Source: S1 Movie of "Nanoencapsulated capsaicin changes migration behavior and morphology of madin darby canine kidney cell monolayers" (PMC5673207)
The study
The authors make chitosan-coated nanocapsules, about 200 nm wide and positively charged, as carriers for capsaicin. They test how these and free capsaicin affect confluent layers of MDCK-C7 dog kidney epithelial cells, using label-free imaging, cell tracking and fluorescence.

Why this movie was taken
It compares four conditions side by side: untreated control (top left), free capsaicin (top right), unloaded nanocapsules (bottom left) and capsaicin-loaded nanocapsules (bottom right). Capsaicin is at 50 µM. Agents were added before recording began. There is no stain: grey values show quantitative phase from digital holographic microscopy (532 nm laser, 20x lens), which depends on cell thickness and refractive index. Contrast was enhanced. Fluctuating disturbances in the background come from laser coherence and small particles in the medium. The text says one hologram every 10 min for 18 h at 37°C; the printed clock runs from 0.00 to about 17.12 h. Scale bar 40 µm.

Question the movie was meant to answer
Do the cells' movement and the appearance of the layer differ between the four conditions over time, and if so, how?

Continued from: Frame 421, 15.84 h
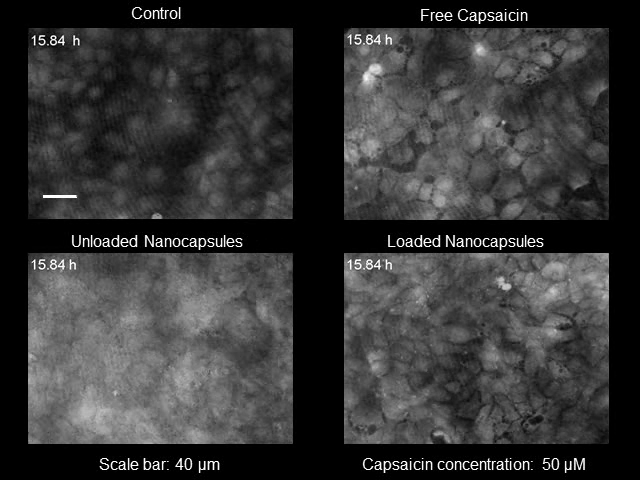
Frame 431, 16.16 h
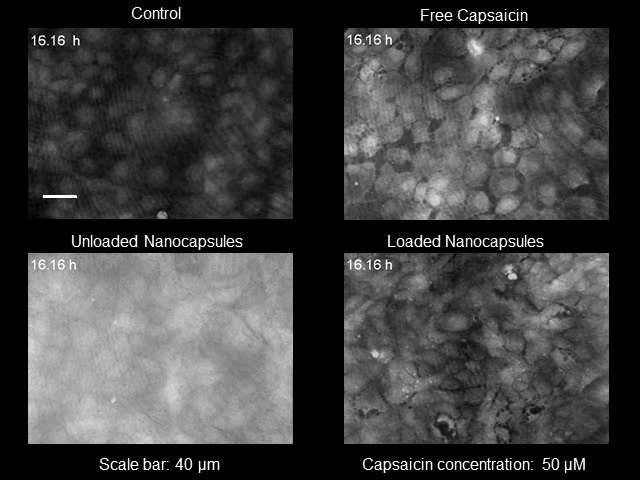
Cells treated with capsaicin-loaded capsules now carry large round holes as well as slits. Near one edge a thick-rimmed cell about 25–30 µm across surrounds a dark interior, and its neighbours hold clusters of smaller round spots, so these are probably vacuolated cells rather than parted margins. On the opposite side the slits look more like a chain of ragged openings. An oval cell domes up between the two regions, its cause unclear. The holes and the two-lobed body (about 15–20 µm) move in similar directions, so the sheet is still moving.

In the free-capsaicin sheet, the paired bodies fade into the layer by 16.00 h, which strengthens the division reading. A few cells near the centre begin to thicken into a bright cluster beside a persistent gap, perhaps by local contraction. Angular gaps left of centre persist, but those along the opposite edge shrink or leave view, so retraction remains locally reversible.

Unloaded-capsule cells gather into a short thick strip by 16.00 h. Thin low-phase lines then appear between some neighbours, without open gaps; the overall brightening is rescaling. Control cells barely shift.

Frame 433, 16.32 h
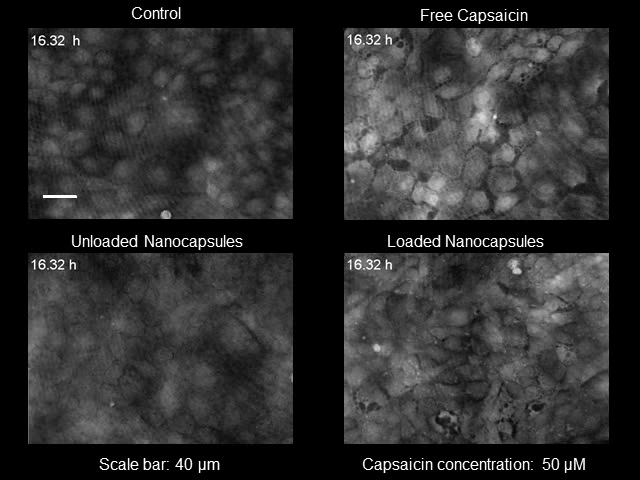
Capsaicin-treated cells keep adjusting their margins, and some openings narrow within about ten minutes, so contacts are probably still dynamic rather than lost. In the loaded-capsule sheet, the ragged chain becomes thinner and more slit-like, as if lamellae partly respread, whereas the round holes inside cells near the opposite edge persist unchanged in kind, as vacuoles would. The oval cell stands out less, which argues against sustained rounding. The holes, two-lobed body and round body each move about 6–8 µm in nearly the same direction, as continuing flow would produce, though drift could explain so short a step.

Free-capsaicin cells partly close the angular gaps left of centre, while low-phase borders still frame the polygonal cells below. The thick central cluster brightens and gains thin dark clefts pointing outward, as contracting cells might. Another compact cell dims without visible daughters.

Unloaded-capsule cells hold their arrangement, including the thick strip and one thin low-phase line between neighbours; their sudden dimming is rescaling. No open gaps appear. Control cells barely shift.

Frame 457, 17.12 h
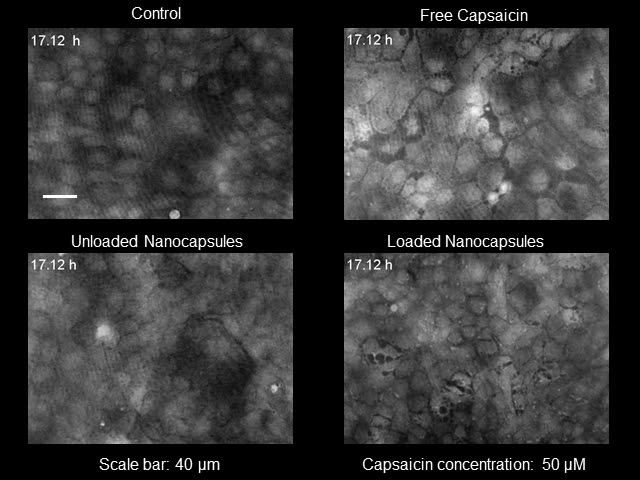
Free-capsaicin cells still divide while their margins stay loosened, so the drug has not simply stopped or killed the sheet. Near its lower edge, a thick oval cell present by 16.64 h becomes two touching bodies by 17.12 h, consistent with mitosis and cytokinesis. Near the centre, a thick cluster grows into the brightest mass in the field, with dark clefts and an open gap at its side, as locally contracting cells pulling from their neighbours might look. Angular gaps persist left of centre.

In the loaded-capsule sheet, ragged openings persist while it travels about 45 µm, and another group appears near the edge by 16.64 h. One step of about 15 µm, between 16.48 and 16.64 h, stands out, so stage shift may contribute. Many openings are strikingly round and clustered inside single cells, so vacuoles explain them better than retracted margins.

Unloaded-capsule cells form no comparable ragged gaps, but a low-phase line lengthens into an arch around a thin area, perhaps a fold or strained boundary. One cell domes up, its fate unresolved. Control cells shift only about 5 µm. Ragged openings therefore still accompany capsaicin, whereas mobility does not require it.

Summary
A confluent MDCK epithelium is held together by junctions coupled to actomyosin, which can still let neighbours slide, round up and respread. Phase reports thickness and refractive index, not junction sealing. Over 17.12 h all four sheets stayed largely continuous and none detached en masse.

Each field travelled mostly as one sheet. The loaded-capsule layer moved from the start, at about 30 µm/h and then about 45 µm/h from roughly 3.7 h, always in nearly the same direction. The unloaded-capsule layer moved at about 15 µm/h, rising to 25–35 µm/h. Control and free-capsaicin layers both averaged about 13 µm/h. Unloaded-capsule cells also formed and dissolved thick ridges, and the control carried a broad smooth mound, perhaps a small dome.

Free-capsaicin cells opened low-phase gaps along one side from about 6.6–7 h, which spread and became ragged by 9.6–11.8 h. Slits appeared with loaded capsules from about 13.4–14.2 h. Margins probably retracted, with some gaps narrowing again. Round dark spots inside cells, probably vacuoles, appeared in both capsaicin layers. Likely divisions occurred in all four sheets, including loaded capsules at 12.00–12.16 h and free capsaicin at 17.12 h, so these cells were not simply arrested or killed.

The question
The movie answers partly. Appearance differs: ragged openings accompany capsaicin, free (13.60, 17.12 h) or encapsulated (17.12 h). The control shows none, and the unloaded-capsule layer only minor ones, such as a small angular patch near 9.4–10.2 h. In an earlier holography study the authors saw dark spots from about 9 h with free capsaicin, most strongly at 17 h with loaded capsules, almost at once with unloaded capsules and never in controls, and read them as tight-junction opening (PMC4429556).

Movement also differs: relative to the sheet's own travel, local speeds vary by about 10 µm/h with loaded and 8–9 µm/h with unloaded capsules, against 5–6 µm/h in control and free capsaicin. So capsules, not capsaicin alone, go with motion.

The common travel cannot be separated from stage drift without fixed markers, and each condition is one field. The layers already looked different at 0.00 h, so initial density or early capsule effects may contribute. Barrier leakiness is not shown.

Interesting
1. Many low-phase openings are round, sharply bounded and inside single cells (free capsaicin from about 13 h, loaded from 15.36 h), and an unloaded-capsule cell carried one from 8.64 h. They are probably vacuoles, so not every dark spot marks an opened junction. Confidence: moderate to high that both kinds exist. Test: membrane and endolysosomal dyes with confocal sections, plus ZO-1 staining.

2. Openings appeared several hours later with loaded capsules than with free capsaicin. Slow release or uptake could delay the drug. Confidence: low, from single fields, with some openings entering from outside the view. Test: replicate fields, measured intracellular capsaicin, and simultaneous transepithelial resistance.

3. Both capsule layers moved more than free capsaicin did. In the paper's calcium movie at 125 µM, loaded and unloaded capsules raise Fluo-4 signal within seconds while free capsaicin barely does, so capsule contact itself may alter adhesion or traction; density could differ too. Confidence: moderate for non-rigid movement, low for cause. Test: density-matched sheets, velocity-field analysis with fixed substrate markers, and soluble chitosan or uncharged-capsule controls.

